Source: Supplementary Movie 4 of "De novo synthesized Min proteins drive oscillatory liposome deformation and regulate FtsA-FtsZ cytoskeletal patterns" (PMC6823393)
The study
The authors make the E. coli division-site proteins MinD and MinE from their genes with a purified cell-free expression mix (PURE system), on flat lipid bilayers or inside liposomes, and test how the proteins behave. No living cells are filmed.

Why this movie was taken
It belongs to the basic description of liposomes making both MinD and MinE, in two lipid compositions. Each liposome encloses the expression mix, both genes, chaperones, extra ATP and 1 µM purified eGFP-MinC. MinC binds MinD, so eGFP-MinC serves as the fluorescent reporter. The frames are greyscale, presumably the eGFP-MinC channel (not labelled). Liposomes (about 1 to 20 µm across) are tethered to the glass and imaged by confocal microscopy at or near their equator, at 37 °C, during expression (experiments run 1.5 to 6 h). Sections play one after another, introduced by title cards: PC/PG liposomes first, then PC/PG/PE/CL, a mixture closer to E. coli lipids. Scale bar 10 µm; frame interval not stated.

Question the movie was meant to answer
Where is the eGFP-MinC signal in each liposome, does it change over time, and does this differ between liposomes, sizes or lipid compositions?

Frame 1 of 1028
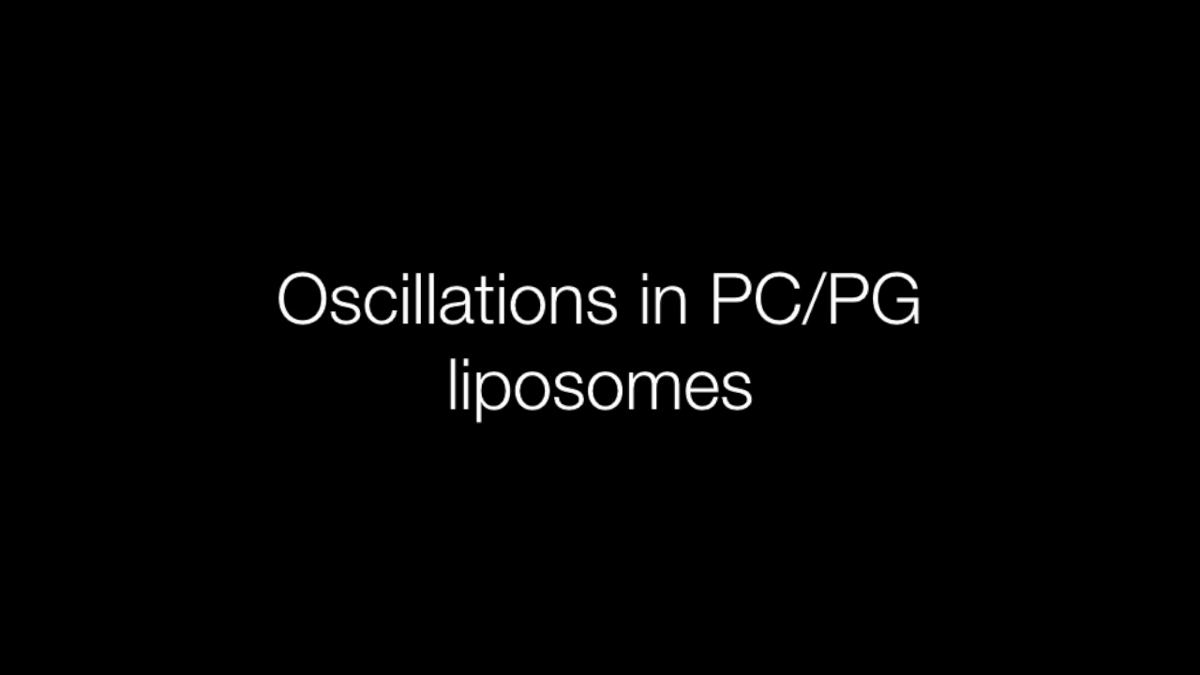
Each liposome in this experiment is a cell-sized compartment in which the PURE system transcribes and translates MinD and MinE from their genes. From work in E. coli and with purified proteins, MinD binds ATP, dimerises and inserts its amphipathic helix into anionic membrane, here supplied by PG, where it recruits more MinD. MinE binds membrane-bound MinD, stimulates its ATPase and releases it, and MinD must exchange ADP for ATP before it can rebind. This cycle of cooperative binding and delayed release can turn a uniform protein distribution into waves or pole-to-pole oscillations, which in the bacterium keep the division inhibitor MinC away from midcell. Here eGFP-MinC rides on MinD, so its signal at the membrane should report where MinD sits, and lumenal signal should report MinC that is off the membrane.

The experiment asks whether proteins made inside the liposome reach a concentration and ratio that sustain this cycle, and whether compartment size and lipid composition alter it. No liposome is visible yet: the opening card only announces oscillations in PC/PG liposomes. That is the authors' label, so the state of the Min proteins, and whether their signal really alternates between membrane and lumen or between opposite sides, remains to be seen.

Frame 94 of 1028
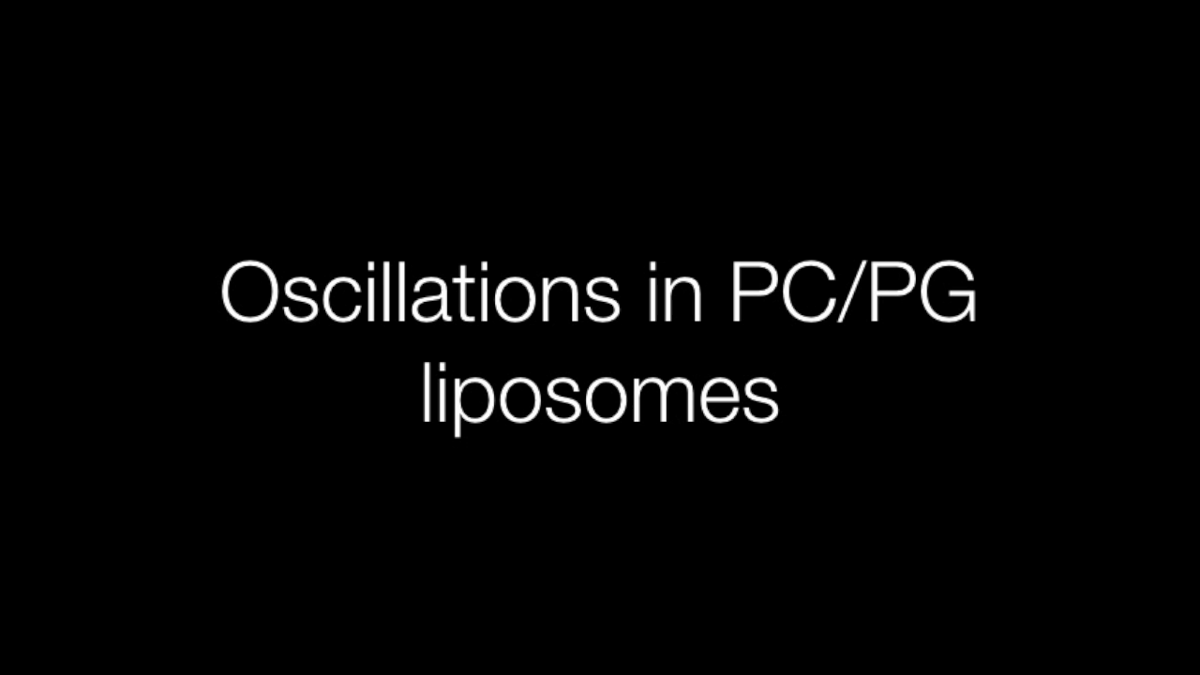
The Min system has still not been shown: the opening card for the PC/PG section stays up through this whole interval, so no liposome, membrane or eGFP-MinC signal can be read. These frames say nothing about whether MinD and MinE have been made or are cycling, and they do not count as time elapsed in the experiment.

The first liposomes should allow a specific test. If MinD and MinE are cycling, eGFP-MinC should leave one stretch of membrane and later return to it, either moving around the rim, switching sides, or exchanging between the whole rim and the lumen. A steady bright rim would instead suggest that MinD is bound without enough MinE activity to release it, and a steadily filled lumen that little MinD is holding MinC at the membrane.

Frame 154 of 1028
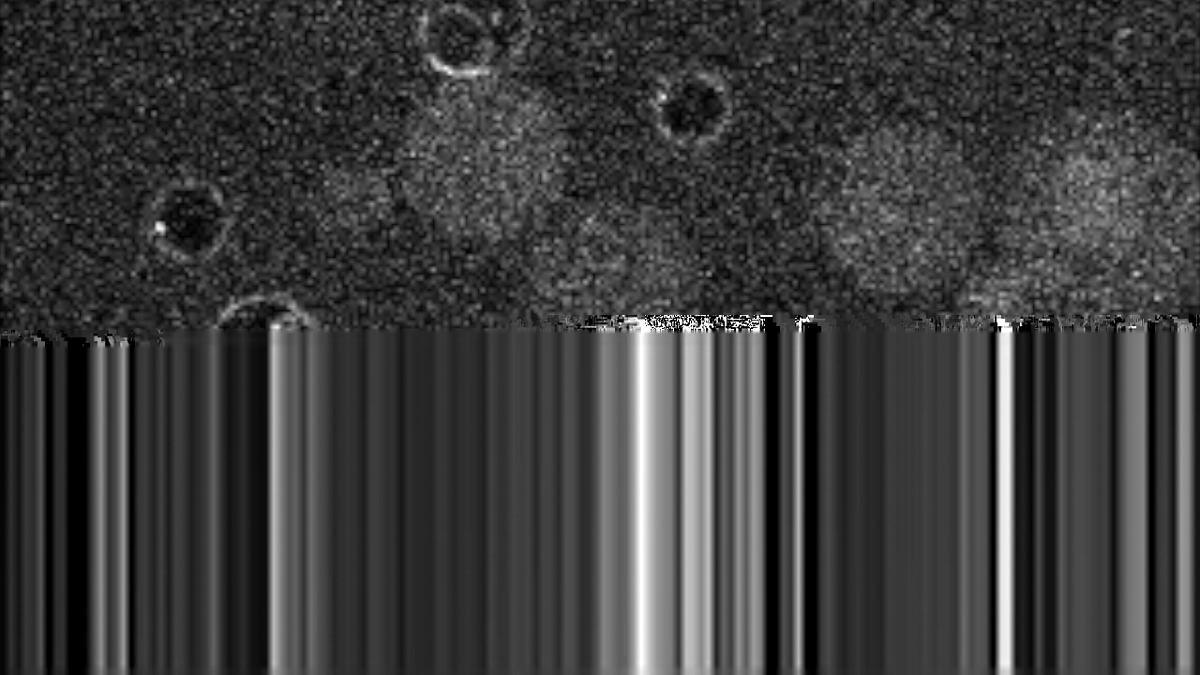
MinD is now cycling on and off the membrane in at least two PC/PG liposomes, carrying eGFP-MinC with it. One upper liposome goes from filled lumen to bright rim with a dark lumen, then back to filled. Its neighbour follows later: its rim lights, stronger on one side, then fades as the lumen refills. The opposite changes in rim and lumen fit a shared protein pool being recruited by MinD, then probably released by MinE. A focus shift is unlikely because neighbours stay steady. A lower liposome is seen only emptying its rim into its lumen.

The different timing implies that each liposome is a separate oscillator. The largest rim-labelled liposome and a smaller one with internal clumps stay bound, while two others stay lumenal in the sampled frames; differing MinD:MinE ratios are one possible reason. Corrupted image data hide the lower liposomes in the last frame, so their state there is unknown.

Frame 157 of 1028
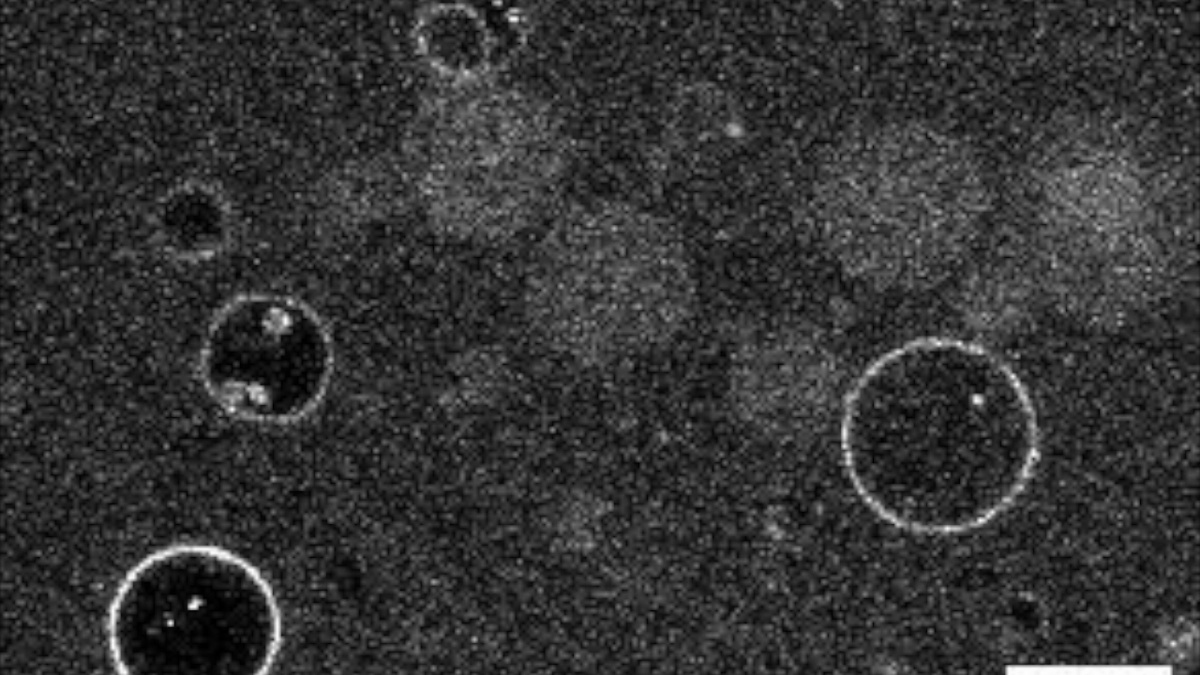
MinD appears to have let go of the membrane in one small upper liposome (about 4 µm across), releasing eGFP-MinC. Its clear rim around a dark lumen gives way, within one image step, to a faint, nearly even signal with one bright spot left at the edge. MinE-stimulated ATP hydrolysis probably drives this release, since it would free MinD and its MinC together. The lumen gains little brightness, so a shift in position or focus is harder to exclude here, although neighbouring liposomes keep their place and sharpness. The small liposome to its left keeps its rim, now a little fainter, so the two do not switch together.

MinD has also rebound in the 10 µm liposome at the lower edge: it was lumenal when last readable and now has a strong rim around a very dark lumen. That completes its cycle, since it was seen releasing a rim earlier. The rebinding itself fell within the corrupted image. The largest liposome and the clump-containing one still hold MinC around their rims, and the diffuse, filled liposomes remain lumenal.

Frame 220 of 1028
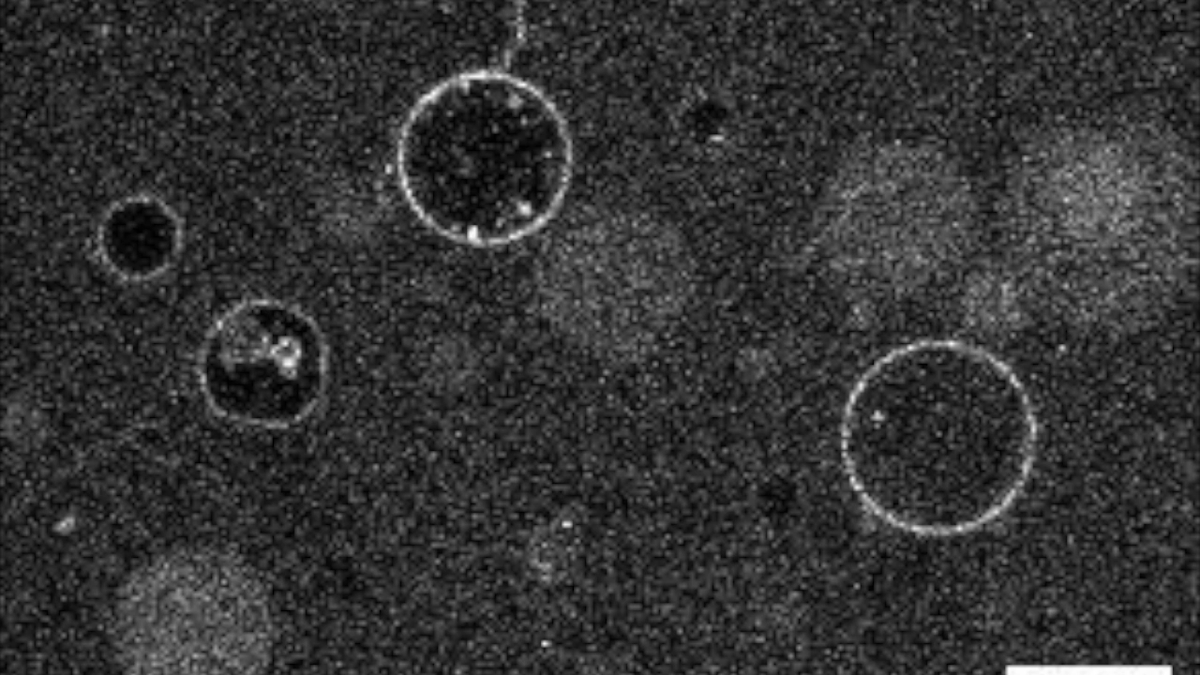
MinD is running repeated cycles of membrane binding and release in three similarly sized liposomes, each about 10 µm across. In the upper one, eGFP-MinC moves from the lumen to the rim; the rim then dims all round as the lumen refills, and after a longer lumenal phase the rim returns, 48 frames after the previous binding. Its neighbour binds later, most strongly on one side, then empties. The lower one holds its rim much longer, for over 30 frames, before releasing MinC into its lumen. Similar size but different timing suggests that each liposome's own protein content, probably its MinD:MinE ratio, sets its cycle.

In the upper liposome, bright internal spots are most abundant when the rim has just formed and fade while the rim is still bright. They are probably small inner membranes that MinD binds at the same time as the outer membrane or slightly earlier, and leaves sooner.

The largest liposome and the clump-containing one keep their rims throughout, favouring bound MinD with too little active MinE; in the same study, liposomes expressing MinD alone hold steady rims. The two filled liposomes on the far side remain lumenal, as MinE-only liposomes do.

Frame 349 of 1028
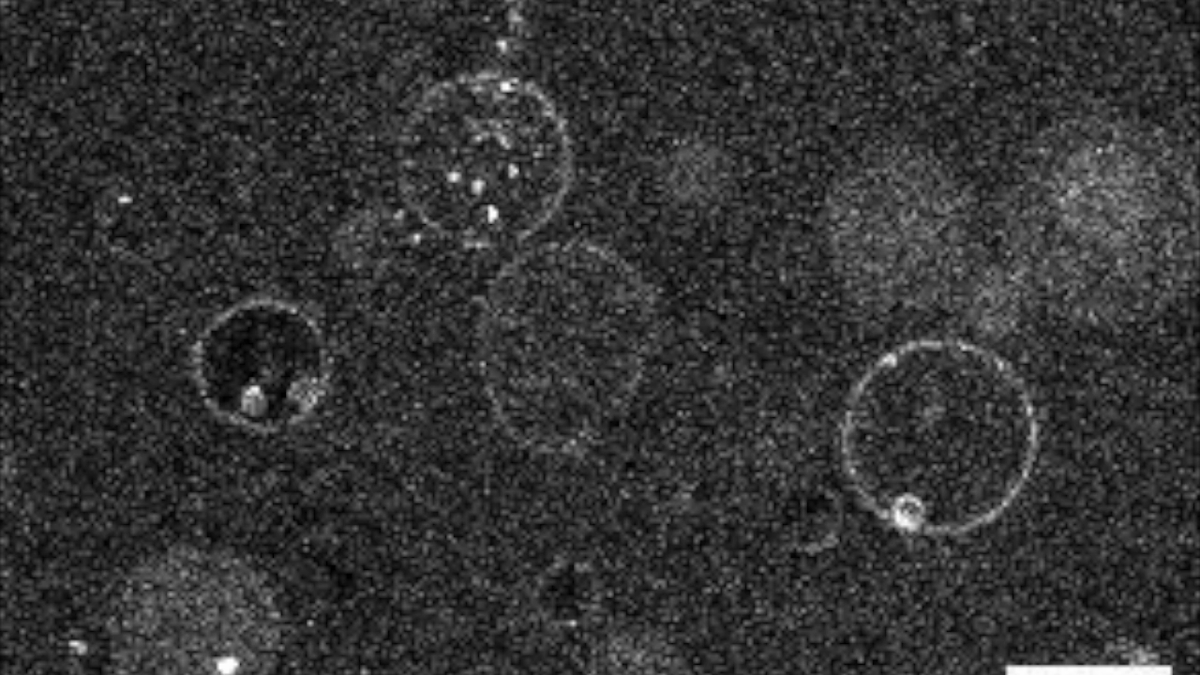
MinD keeps cycling on and off the membrane in the three 10 µm liposomes, each on its own schedule. The lower one goes from lumenal eGFP-MinC to a bound rim, empties, binds again around a dark lumen and is now lumenal. The upper one releases, binds and releases twice more about 46 frames apart, and is now beginning to bind again, with a faint rim and many bright inner spots. A small liposome beside it gains and loses a rim three times, about 34 frames apart, so compartments of about 4 µm cycle too, and here faster.

The upper liposome's neighbour elongates when MinD is bound: its outline becomes egg-shaped with a strong rim, up to about 1.3 times as long as wide, and rounds up again when MinC is lumenal. The upper liposome stays circular when bound. MinD insertion probably deforms a slack membrane; in the same study, dye-labelled liposomes also elongate periodically with Min binding.

The largest and clump-containing liposomes never lose their rims, and the former gains a vesicle-like inner ring. Its rim slowly dims by about a tenth while its lumen brightens, so MinC is shifting gradually off the membrane rather than only bleaching. The two filled liposomes stay lumenal.

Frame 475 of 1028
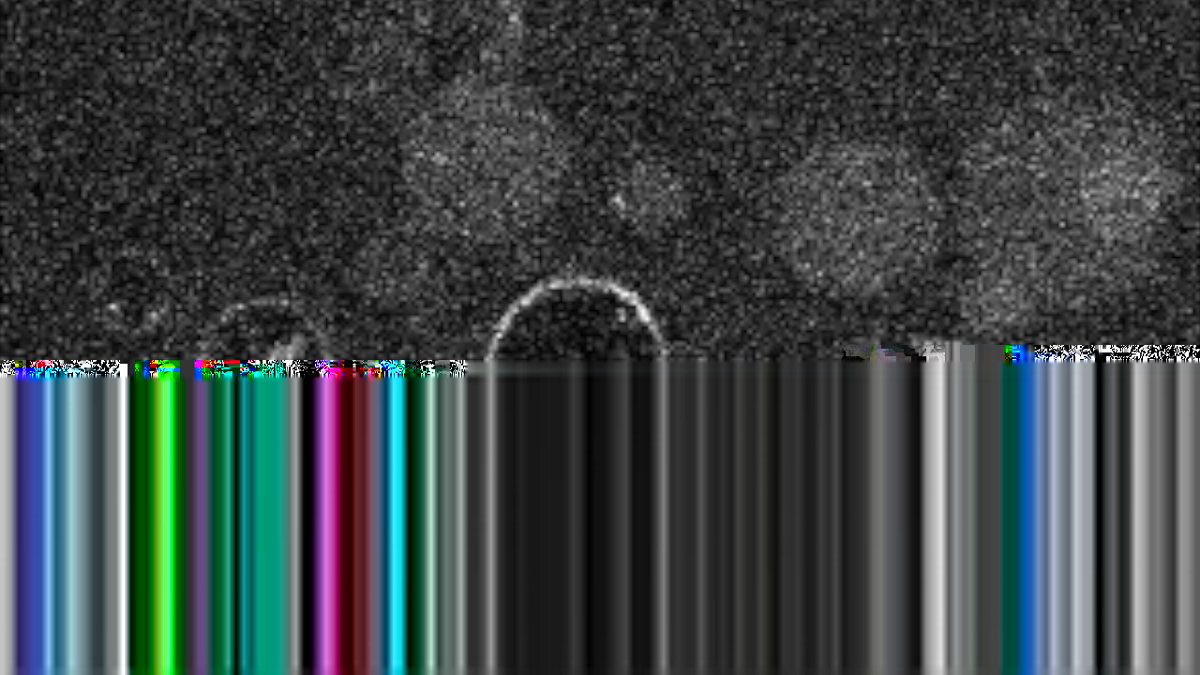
MinD cycling continues in the three 10 µm liposomes, with periods little changed but cycles becoming slightly shallower: when bound, the lower liposome now clears its lumen less completely than it did early in the section. ATP and active MinE clearly still sustain release. The upper liposome and its neighbour take opposite states: when one holds eGFP-MinC at its rim, the other has it in the lumen, and they swap repeatedly. Separate membranes make this more likely two similar periods out of step than coupling, and the delay between them has drifted since the first cycles. The lower liposome gains a strong rim around a dark lumen, releases MinC, then binds again and is still bound when corrupted data hide it. The small liposome beside the upper one rebinds and refills repeatedly, and one touching the largest liposome binds twice in full.

The neighbour is rounder when MinC is lumenal but oval or egg-shaped when its rim is labelled, from strong binding until the rim has faded. This recurs in every bound phase fully seen, which favours reversible deformation by bound MinD over chance movement through the image plane.

The largest liposome keeps its rim, which goes on dimming slowly as its lumen brightens, until it is hidden. The clump-containing one stays bound while its probable inner membranes drift. The two filled ones remain lumenal.

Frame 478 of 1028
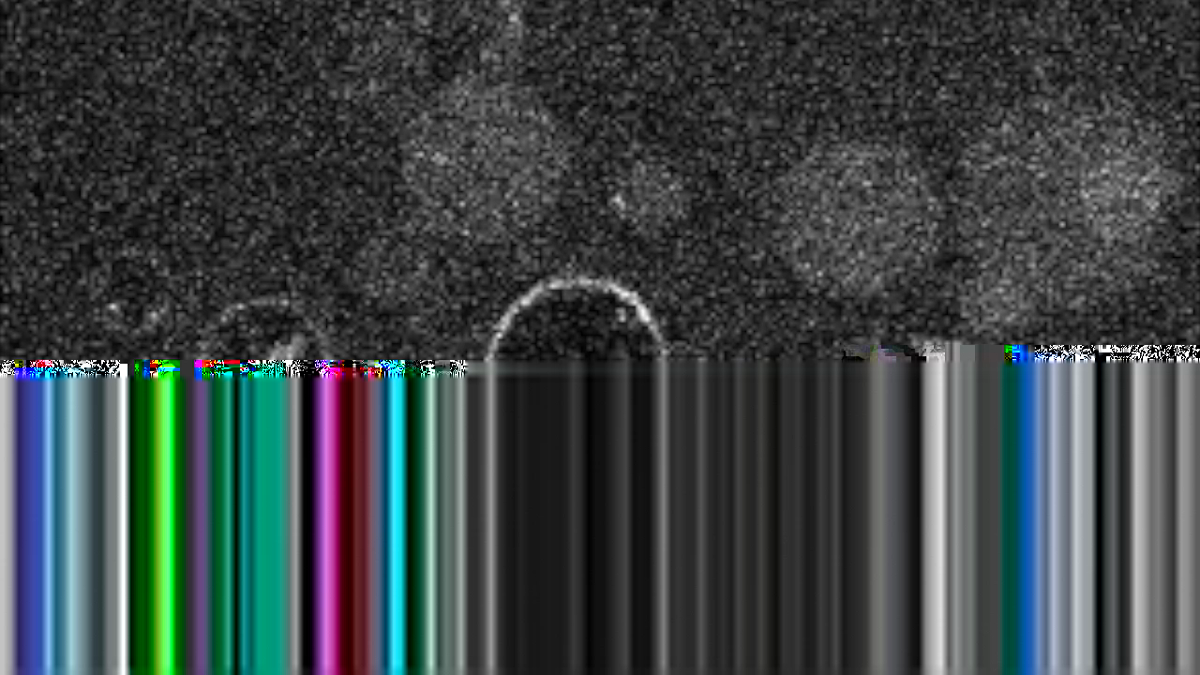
The Min system shows no change here. Even the grain of the noise is the same, so this is most likely the same confocal image held on screen, with no experimental time passing. It therefore cannot count as evidence that any liposome's binding state is stable.

The upper liposome and the small one beside it still hold eGFP-MinC in their lumens, so little MinD is holding it at their membranes. The neighbour below keeps MinC on the visible part of its rim around a dark lumen, the MinD-bound phase. The clump-containing liposome also keeps its rim label, and the two far-side liposomes remain lumenal. The corrupted region still hides the lower liposomes, including the cycling one, which was bound when last seen, so whether MinD there is still bound cannot be read.

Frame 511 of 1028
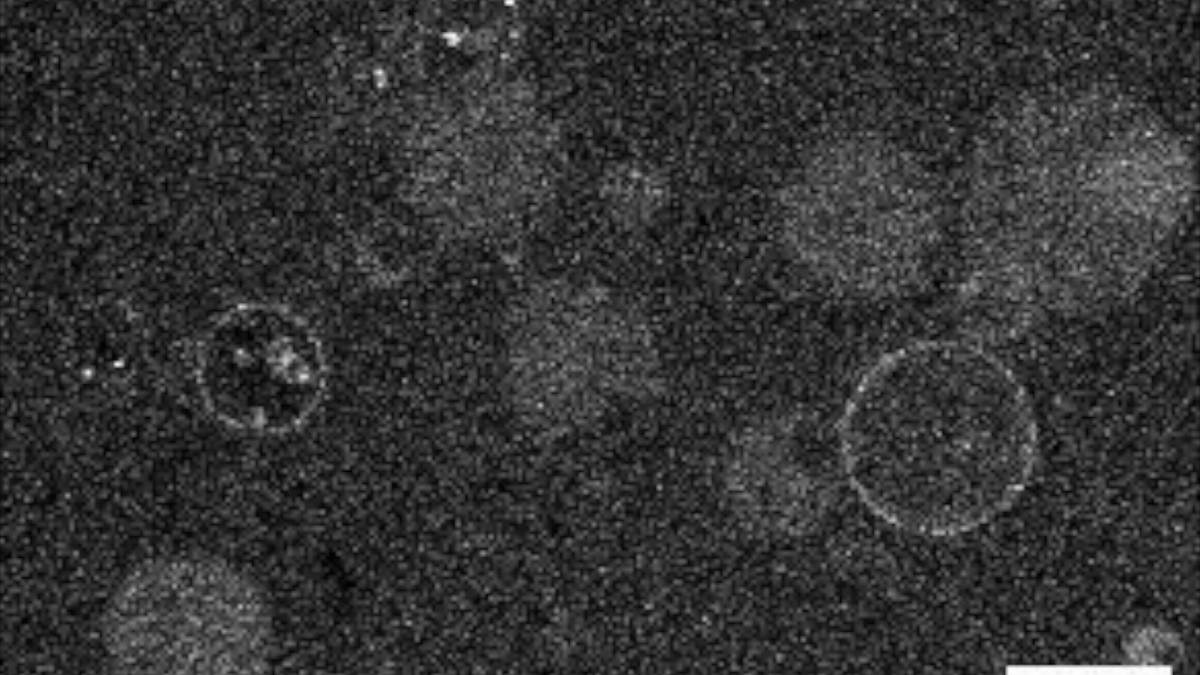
MinD completes a full cycle in the upper liposome: eGFP-MinC leaves the lumen for the rim and inner membranes within one image step, then returns more gradually. The lumen is already brightening while the rim persists, and by the end the rim and inner spots are gone. Fast binding fits cooperative MinD recruitment; the slower decline probably reflects MinE catching up and releasing MinD. This rim is the weakest of its series and lasts longer than the first ones, with more MinC left in the lumen, so the oscillation has become shallower without losing its rhythm. The small liposome beside it binds and releases too, emptying its rim sooner. The lower 10 µm liposome, readable again, goes from strong rim to filled lumen.

The upper liposome's neighbour is already elongated, about 1.2 times as long as wide, while its rim is bright. It stays elongated as the rim fades and rounds up once MinC is lumenal, so the shape follows bound MinD through the whole bound phase.

All three 10 µm liposomes are now lumenal, probably by coincidence. The small one touching the largest also exchanges a rim for a filled lumen, while the largest and clump-containing liposomes stay bound, the largest more weakly than at first, and the far-side pair stays lumenal.

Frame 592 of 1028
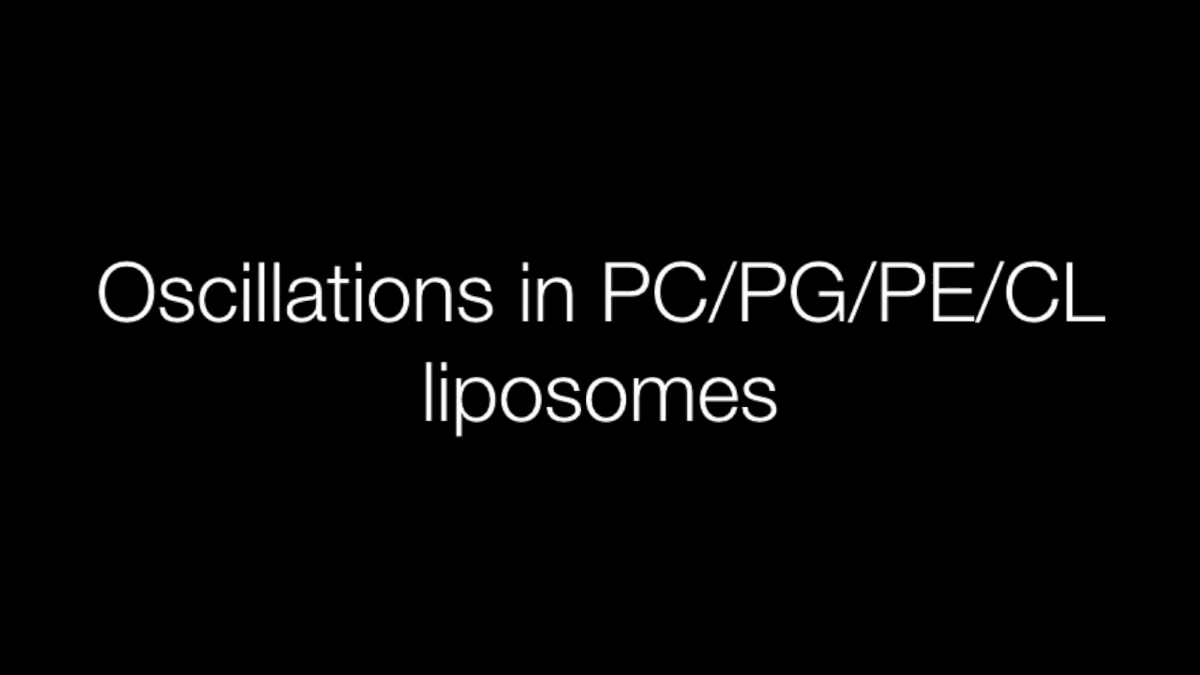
The PC/PG liposomes have left view with MinD cycling still under way in several of them, so PC and PG alone can support repeated membrane binding and release; PE and cardiolipin are not required. The three 10 µm liposomes were last seen lumenal, and nothing shows whether they rebind. The card now announces oscillations in PC/PG/PE/CL liposomes, again the authors' label, and no Min protein can be read yet.

These lipids could shift the cycle. Cardiolipin is anionic and, in other work, favours MinD's amphipathic helix; MinE also contacts anionic lipids. PE and cardiolipin are cone-shaped and may loosen headgroup packing, easing helix insertion. Stronger MinD binding would probably lengthen the bound phase, whereas MinE retention could speed its release.

The next liposomes are a separate population with their own expression histories, so differences between them and these few PC/PG liposomes need not come from lipids. With no frame interval given, periods cannot safely be compared either.

